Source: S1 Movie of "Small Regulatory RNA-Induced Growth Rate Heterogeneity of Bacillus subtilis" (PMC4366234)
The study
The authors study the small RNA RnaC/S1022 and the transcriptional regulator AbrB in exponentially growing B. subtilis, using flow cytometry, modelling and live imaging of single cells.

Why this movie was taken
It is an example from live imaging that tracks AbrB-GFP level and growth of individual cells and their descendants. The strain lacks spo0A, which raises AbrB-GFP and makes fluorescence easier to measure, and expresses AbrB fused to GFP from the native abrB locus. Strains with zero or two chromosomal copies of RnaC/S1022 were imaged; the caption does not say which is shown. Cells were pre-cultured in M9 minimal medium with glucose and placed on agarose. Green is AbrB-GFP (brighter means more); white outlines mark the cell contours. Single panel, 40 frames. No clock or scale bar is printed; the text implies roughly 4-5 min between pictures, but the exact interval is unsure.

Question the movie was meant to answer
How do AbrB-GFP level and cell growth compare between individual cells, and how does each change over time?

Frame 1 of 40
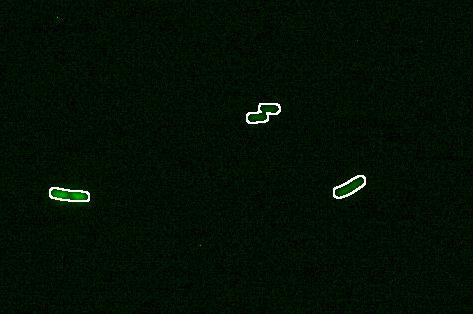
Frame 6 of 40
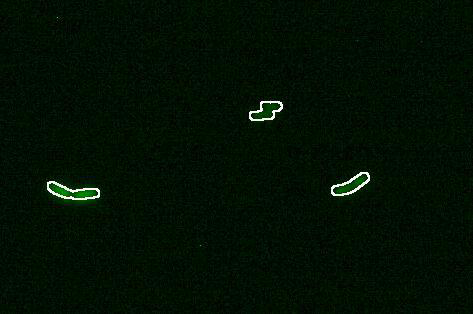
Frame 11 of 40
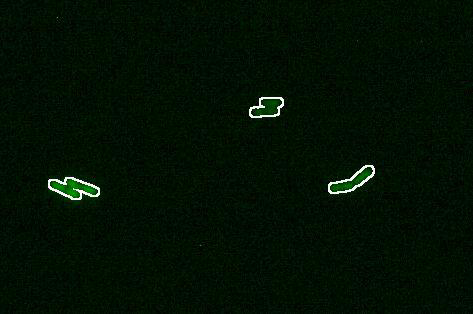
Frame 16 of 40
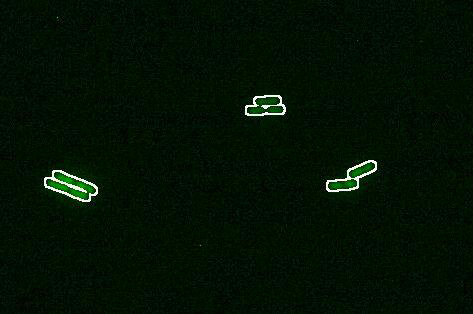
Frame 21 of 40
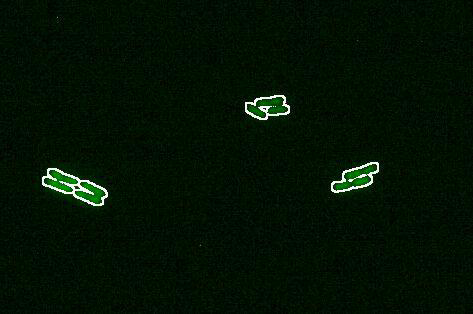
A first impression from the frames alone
Founder AbrB-GFP level ranks later growth, and both differences fade together. In the frames, the brightest founder's family lengthens about tenfold by the end, against about sixfold (intermediate) and fivefold (dim). Early length doubling takes about 13, 20 and 25 pictures respectively. Relatives stay alike for one to three divisions, so the state is inherited but wears off. The strains are genotypically identical and share one agarose field, so the difference is non-genetic. Inference: AbrB may promote growth, or a shared physiological state may set both. With three families, the ranking could arise by chance.

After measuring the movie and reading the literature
AbrB-rich bacterium outgrows dimmer neighbours until they catch up
In the one movie, the bacterial family that began with most of the regulator AbrB grew faster than its two dimmer neighbours, which then gained AbrB and reached the same growth rate within about three hours, as the source paper already plots for two of the three families.

Three families of Bacillus subtilis grow on one agarose field, and the first reader proposed that founder AbrB-GFP ranks later growth and that both differences fade. Two limits come first. There is one movie and three families, and no test of cause is possible in it. And the full ranking lasts only about ten frames: in frames 11-20 the right family has more AbrB-GFP than the top family (66 against 47) yet grows no faster, and in frames 21-29 the two grow alike.

What holds is plain. AbrB-GFP begins at 93, 45 and 35 and ends at 92, 92 and 83. Over frames 1-9 the families grow at 0.71, 0.42 and 0.21 per hour, in the same order by three of three area measures; the bright family leads both others to frame 29, and in frames 31-40 all three are alike, at 0.63, 0.69 and 0.68. A hot pixel shows no trend and the bright family stays level, so the dim families' rise is not a display effect. The reader's tenfold and sixfold lengthening matches S9 Fig.

This is what the paper chose the movie to show. Fig 8C is its montage, Fig 8A gives the correlation over 71 microcolonies, and S9 Fig plots two of the three families with GFP converging. The text describes the slow rise of the low cell and its later faster growth. In bulk, abrB is needed for growth on M9-glucose and IPTG-driven AbrB restores it with dose. Fig 7 does not test whether natural differences between single cells work the same way.

I put AbrB-limited growth with convergence at about 55%, and a shared physiological state, such as recovery after transfer, at about 40%. The second gains from the two dim families: at matched GFP of about 81 the top family grows faster than the right in three of three measures. I looked for an order of events. In the right family AbrB rises before growth in twelve of twelve fits; in the top family growth comes first in nine of twelve, but the result depends on the area measure. With merged outlines and S9's more gradual growth curve, this is a lead, not a finding.

Two cautions about the paper: its text dates the AbrB rise after 150 min, whereas S9 shows it mostly before, and its 'specific' length increase is not divided by cell length. The nearest paper is the source itself; only the third family's course is left over. A constitutive reporter together with an AbrB pulse would settle the cause.

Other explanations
1. Shared physiological state, such as recovery from transfer to the pad, with AbrB mainly a reporter: about 40%. For: growth and AbrB part company in the two dim families (frames 11-29), and all 3 families reach a similar final growth. Against: bulk dose response in Fig 7. Untested here.
2. Chance: the exact order of 3 families has probability 1/6, so the movie alone proves nothing; the 71 colonies of Fig 8A argue against pure chance in general.
3. Display scaling, illumination, bleaching or contour inflation: about 5% as the main cause, opposed by the hot pixel, background and level bright family. Scattered light from neighbours may add a little late; the right family rises while still one or two cells.
4. Slower dilution in slow growers: gives the opposite starting rank (slow cells would be brighter); may assist the later climb.
5. Metric: the paper's 'specific' length increase is per founder per hour and not divided by length, so longer founders score higher in Fig 8A. My log slopes are relative, so the movie result does not depend on it.

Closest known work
PMC4366234 (opened, source paper): same movie and same claim. Left over: the third family's time course and the failure of AbrB to rank the two dim families after about frame 10.
PMC9160880 (opened, passages): constitutive high AbrB restores growth of a genome-reduced B. subtilis; population level, no single-cell lineages.
PMC6192656 (opened, passages): model of how expression and growth noise affect each other, reproducing Kiviet et al. in E. coli; same causal question, other organism and gene.
PMC12456302 (opened, passages): founder states kept through microcolonies in other species and reset at stationary phase; here the difference fades within about three hours of growth.
PMC5732988 (not opened, abstract opening only): heterogeneous abrB expression in B. thuringiensis.

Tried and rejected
Per-cell lengths from contour components: touching cells share merged outlines. Nine-frame sliding slopes: noisy at merges; frames 6, 10, 13, 30 and 35, where outlined area drops, were left out of later fits. Within-family GFP-growth correlation of 0.64-0.85: trends and overlapping windows inflate it, so not used as evidence. Opposite timing of growth and AbrB in the two dim families: rechecked in a check with three area measures and four polynomial degrees; a quadratic shrinks it to 1-3 frames, and core area reverses the top family in 3 of 4 fits, so it is a weak lead only. S9, read by eye, gives the right family about 0.44/h to 75 min, about 0.6 to 150 min, then 0.73, a shorter delay than my 12 frames. Matched GFP of about 51: equal growth by filled area and mid-outline, but right above top by core area (0.47 versus 0.36).

